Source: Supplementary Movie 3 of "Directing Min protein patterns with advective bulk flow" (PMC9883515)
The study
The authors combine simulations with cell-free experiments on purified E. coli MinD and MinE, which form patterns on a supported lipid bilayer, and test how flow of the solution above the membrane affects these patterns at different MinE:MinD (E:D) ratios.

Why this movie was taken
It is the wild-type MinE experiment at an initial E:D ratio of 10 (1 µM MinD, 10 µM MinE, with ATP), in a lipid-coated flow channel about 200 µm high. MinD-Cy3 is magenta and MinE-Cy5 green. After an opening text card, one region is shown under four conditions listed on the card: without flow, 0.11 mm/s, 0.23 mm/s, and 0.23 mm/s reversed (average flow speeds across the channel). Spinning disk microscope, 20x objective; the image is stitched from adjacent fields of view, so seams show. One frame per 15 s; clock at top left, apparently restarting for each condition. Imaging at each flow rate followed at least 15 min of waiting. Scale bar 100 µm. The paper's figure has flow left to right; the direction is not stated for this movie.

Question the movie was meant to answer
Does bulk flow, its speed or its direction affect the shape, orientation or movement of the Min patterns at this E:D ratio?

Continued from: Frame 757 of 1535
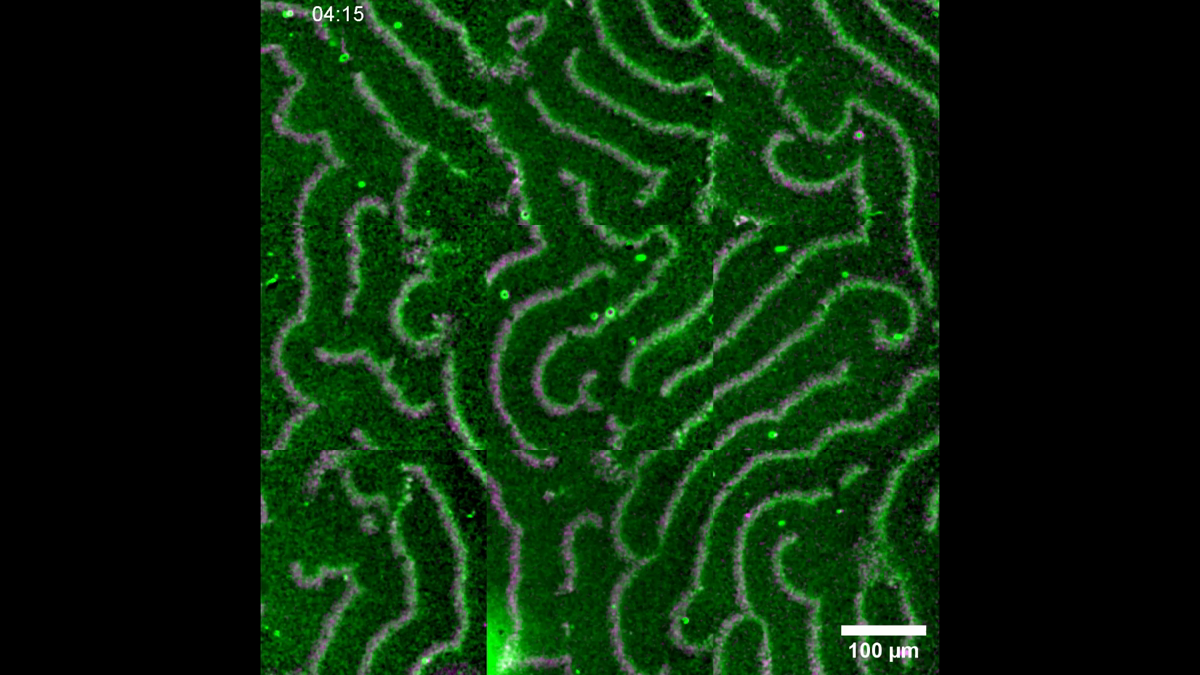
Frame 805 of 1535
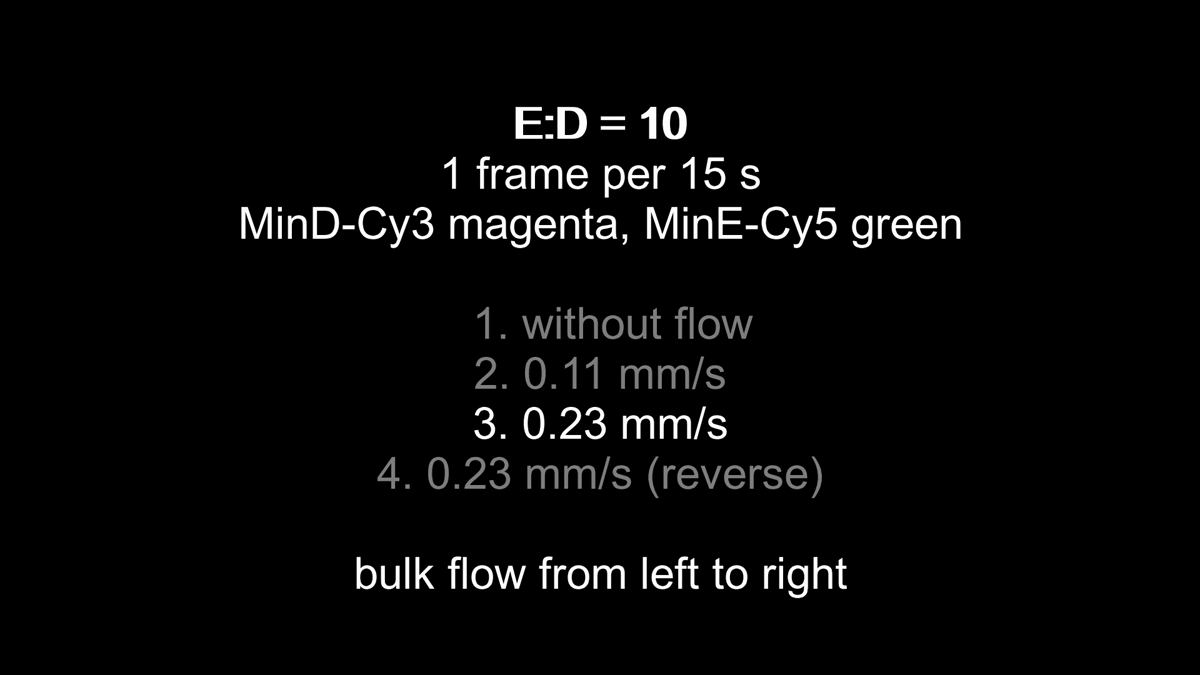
At 0.11 mm/s, MinD and MinE keep up their upstream-moving waves to the end of the recording. The central curved fronts advance about 30–35 µm in 30 s, and the train is resupplied from within. The innermost band's curled end splits off, joins the next band downstream and becomes the new inner front, while a small MinD spot remains inside it, perhaps the seed of the next hook. Above it, fronts close another triangle, which vanishes as the upstream pieces fuse into one wave. A bright MinE rod beside the fused front is probably a drifting aggregate, but a fainter MinE-rich speck with almost no MinD also stays at the collision point, as in earlier cycles. That fits fronts annihilating there, with MinE leaving after MinD.

The card now doubles the flow in the same direction, to roughly 7 µm/s at 1 µm above the membrane. If displacement of dissolved protein causes the bias, faster flow should suppress more downstream-going fronts, unless the effect has saturated. No response is visible yet.

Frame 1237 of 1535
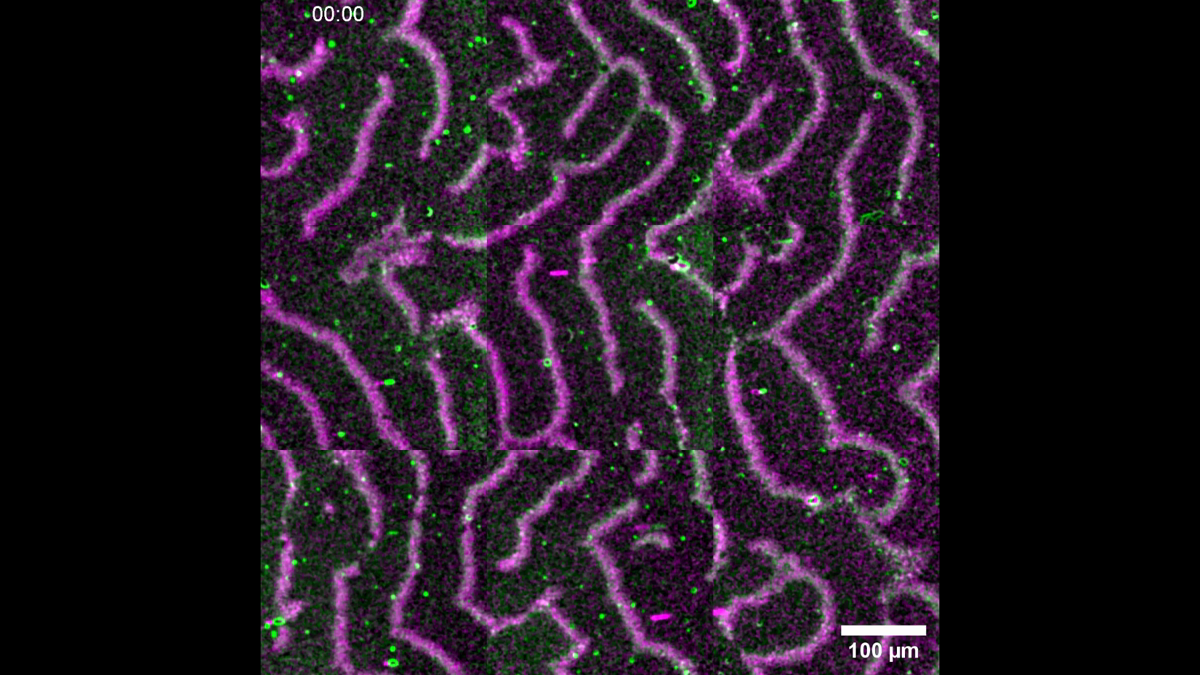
At 0.23 mm/s in the original direction, MinD and MinE waves run upstream even more uniformly. From 00:00 to 04:45 almost the whole membrane carries upstream-going fronts, against roughly nine-tenths of the wave signal at 0.11 mm/s, and many more bands lie across the flow. Free ends and spiral tips are fewer, probably because downstream-going fronts die out before they can curl. The fronts still cover about 20 µm in 15 s, about 60 µm apart, but return every 51–52 s, slightly later than before. MinE sits about 2 µm toward the downstream edge of the MinD bands, as a trailing stripper should. A nested source in the centre keeps feeding new arcs, and a ragged, diffuse MinD band near the upstream end recurs each cycle, so order remains incomplete.

The next card states that flow now runs right to left at the same speed. The first image afterwards already shows a reorganised pattern: many bands bulge toward the new upstream side, cusps point the other way, and MinE lies on the opposite edge of the bands. These signs suggest that the fronts have turned round, though one time point cannot prove it. Bands are often 60–80 µm apart, with hooks and diffuse MinD patches still present. The turnaround itself fell in the unrecorded wait.

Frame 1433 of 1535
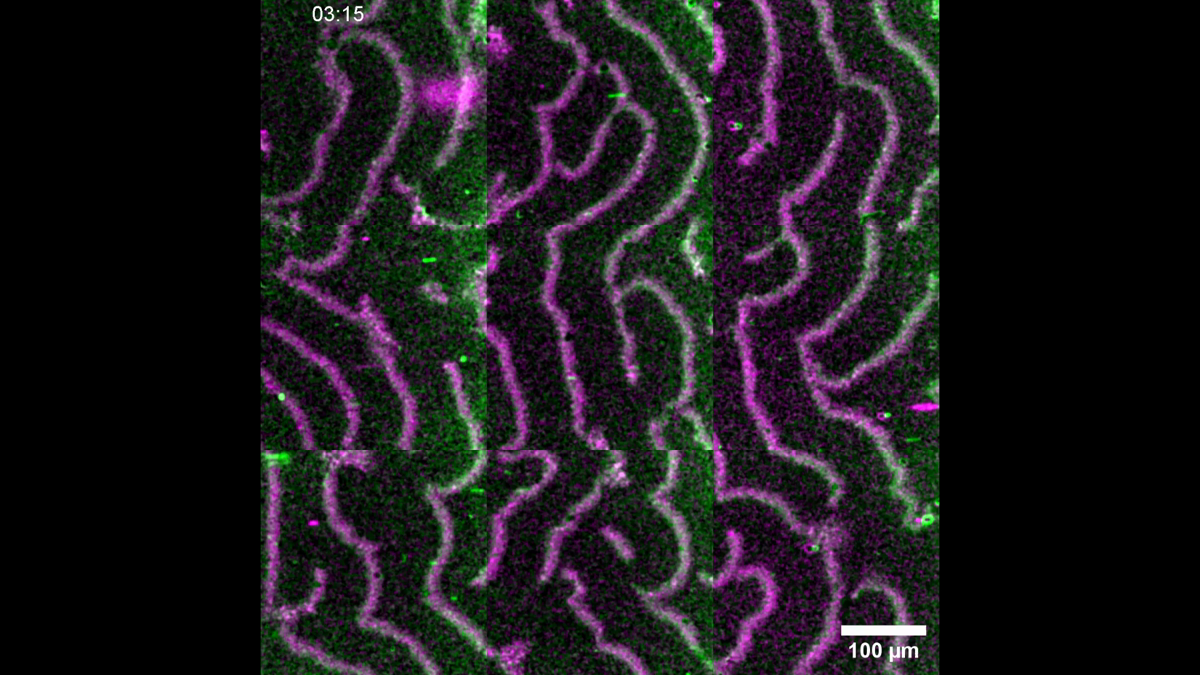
With the flow reversed, MinD and MinE waves have turned round too and again travel upstream. In every 15 s step the bands keep their shapes and shift about 20 µm toward the new upstream side. The pattern nearly repeats every 60 s, but at 03:15 many bands sit about 10–15 µm short of their 02:30 positions, on the downstream side, which fits a cycle of about 55–56 s. This argues that transport of dissolved protein, rather than a fixed membrane asymmetry, sets the heading.

With typical spacing near 70 µm, the fronts still move at about 1.3 µm/s. Yet forward flow at the same speed gave about 60 µm and 51–52 s, so the longer cycle is not set by flow speed alone. Ageing of protein or ATP, or memory of the earlier pattern, may contribute.

Alignment across the flow is also creeping up, perhaps because the pattern is still settling after the reversal. The change is not simple at each site: a diffuse MinD patch at the left is present at 00:00 and 01:00, looks sharper at 02:00, but is diffuse again at 02:45. Its sharpening belongs mainly to the cycle. Small curled sources persist elsewhere.

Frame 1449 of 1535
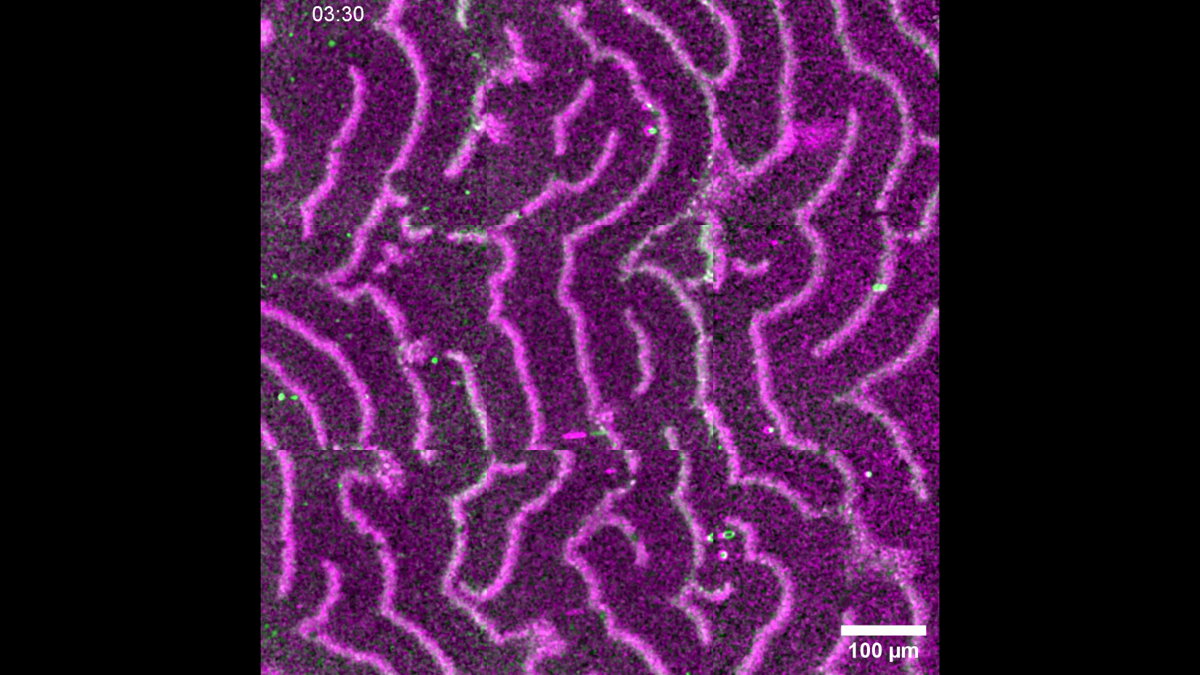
MinD and MinE fronts keep travelling against the reversed flow, which the preceding card states runs right to left. Nearly every recognisable band keeps its shape and shifts about 17–20 µm upstream in 15 s, about 1.2–1.3 µm/s. That is only about a quarter to a third of the spacing between bands, so neighbouring bands cannot be confused. The reversal is firm, which strengthens the case that transport through solution steers attachment.

The fronts also exchange partners as they advance. At a cusp in the downstream-pointing notch on the right, the connecting limb vanishes: the leading arcs remain joined, while the band behind is left with a free end. The arch at upper left and a central limb separate similarly. Probably the facing fronts annihilate where neither has recovered membrane ahead, leaving ends that can seed new hooks.

The field-wide rise in MinD background, with MinE falling, is probably optical.

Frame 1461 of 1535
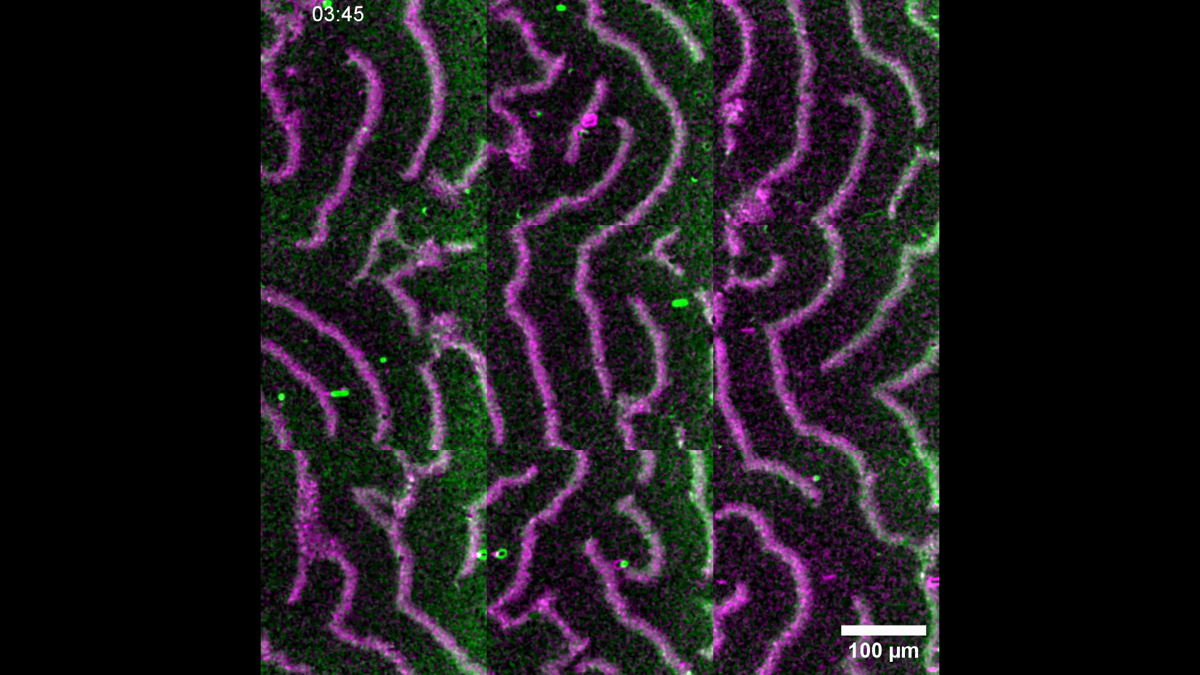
MinD and MinE fronts keep heading upstream, shifting another 17–20 µm in 15 s, and now reconnect as well as break. Free downstream ends reach back and join the band behind: a short central piece lengthens into it, and similar links form at left and lower left. Diffuse MinD preceded several of these joins, probably marking recovered membrane where the two fronts' binding zones merge before MinE sharpens them; one patch at upper right faded without forming a link, so it is not a reliable predictor.

Elsewhere, the loop at lower left opens into two limbs, a long upper-left band splits, and the central triangle shrinks to a small remnant, as expected when facing fronts annihilate. The deep notch at right retracts roughly 40 µm, about twice the band advance, because its oblique sides consume each other. Retraction removes oblique stretches while reconnection renews hooks, so a single step shows no clear net gain in alignment.

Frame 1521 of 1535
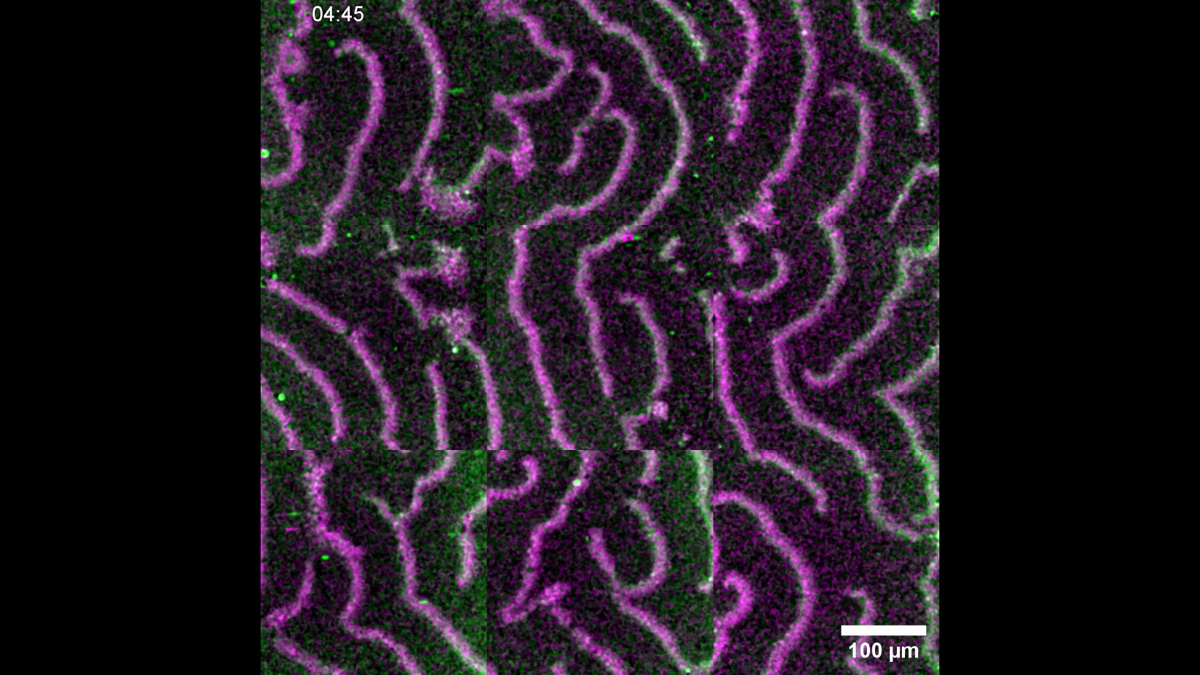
MinD and MinE waves complete slightly more than one cycle against the reversed flow. At 04:45 the bands nearly match those at 03:45 but lie about 5–8 µm farther upstream. Each front has taken its upstream neighbour's place and just passed it, so the period is about 55 s.

The rearrangements belong to this rhythm too. In the centre, a hooked band's free end reaches back and touches the band behind by 04:00. By 04:15 it has fused with that band's upper arc, cutting off the lower limb. The joined fronts then retract as a notch and close a triangle, leaving small remnants, while the severed limb becomes the next hook. Thus collisions both remove fronts and supply free ends, probably re-entering membrane once it can bind MinD again.

The deep notch at right is likewise back almost where it was, and diffuse MinD patches recur at similar sites, so these local defects are sustained. Across the whole membrane, however, bands have become somewhat better aligned across the flow since this recording began, reaching about the level seen under forward flow at the same speed. The pattern is therefore probably still settling, and its remaining disorder cannot be taken as final.

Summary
MinD-ATP binds the membrane cooperatively and recruits MinE, which triggers ATP hydrolysis and releases MinD to recharge. Repeated across the bilayer, this cycle carries waves forward by new binding ahead and release behind; MinE peaks about 2–3 s after MinD at each spot.

Without flow, MinD and MinE formed spirals and colliding bands running in all directions, with a modest excess toward one end of the channel. Waves passed about every 47 s, spaced about 50 µm apart and moving at roughly 1.1 µm/s.

At 0.11 mm/s, the pattern was already reorganised at 00:00. Long bands, often about 60 µm apart, travelled mainly upstream at about 1.2 µm/s and recurred about every 49 s, while small curled sources persisted.

At 0.23 mm/s in the same direction, nearly all fronts ran upstream and more bands lay across the flow. Spacing stayed near 60 µm; the period was 51–52 s.

After reversal at 0.23 mm/s, fronts again moved upstream, now in the opposite direction, at about 1.3 µm/s. Spacing was about 70 µm and the period about 55–56 s. Alignment improved slowly during this recording, although fronts kept annihilating and rejoining at the same sites. Flow probably acts by displacing dissolved proteins before they rebind.

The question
Flow affects shape, orientation and movement. Spirals without flow (frames 137–430) gave way to bands lying partly across the flow and moving upstream at 0.11 mm/s (505–800), then to a better-aligned upstream train at 0.23 mm/s (871–1170). Reversal turned the heading round (1237–1534), and MinE switched to the opposite edge of the bands. This argues against a fixed membrane asymmetry. The reverse card itself states that flow runs right to left.

The answer is clear for the presence and direction of flow. Doubling the speed went with stronger alignment and fewer free ends, while front speed hardly changed. Speed and elapsed time rose together, however, there was no return to rest, the onset of each response was not recorded, and one region cannot show reproducibility.

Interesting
1. Waves run against the liquid. Recharged MinD may arrive preferentially on the upstream side, or MinE released in its reactive form may be swept downstream and inhibit binding there. The heading is firm, the mechanism a guess. It is not general: in the study's companion movie at E:D 2 (corrected 1.3), waves under flow head downstream. Stepping E:D between these values at one flow speed, with wild-type MinE and with MinE held in its reactive form, would show where the heading flips and whether MinE switching is needed. Imaging every few seconds would avoid confusing one band with the next.

2. Cycle time lengthened in every successive recording, while front speed changed little. Flow may delay membrane recovery by redistributing MinE, but forward and reversed flow at the same speed differed by about 4 s and about 10 µm in spacing, so speed alone cannot explain it. Ageing of protein or ATP, or incomplete settling, is equally possible. Random order of flow speeds, returning to no flow, would separate these.

3. Hooks keep re-forming, and diffuse, MinE-poor MinD patches recur at similar sites within each recording. Free ends may re-enter recovered membrane, while patches may mark local MinE shortage or bilayer differences. The recurrence is fairly secure, the causes are not. Bilayer mapping with a lipid dye and FRAP, plus restarting the pattern over the same membrane, would test this.

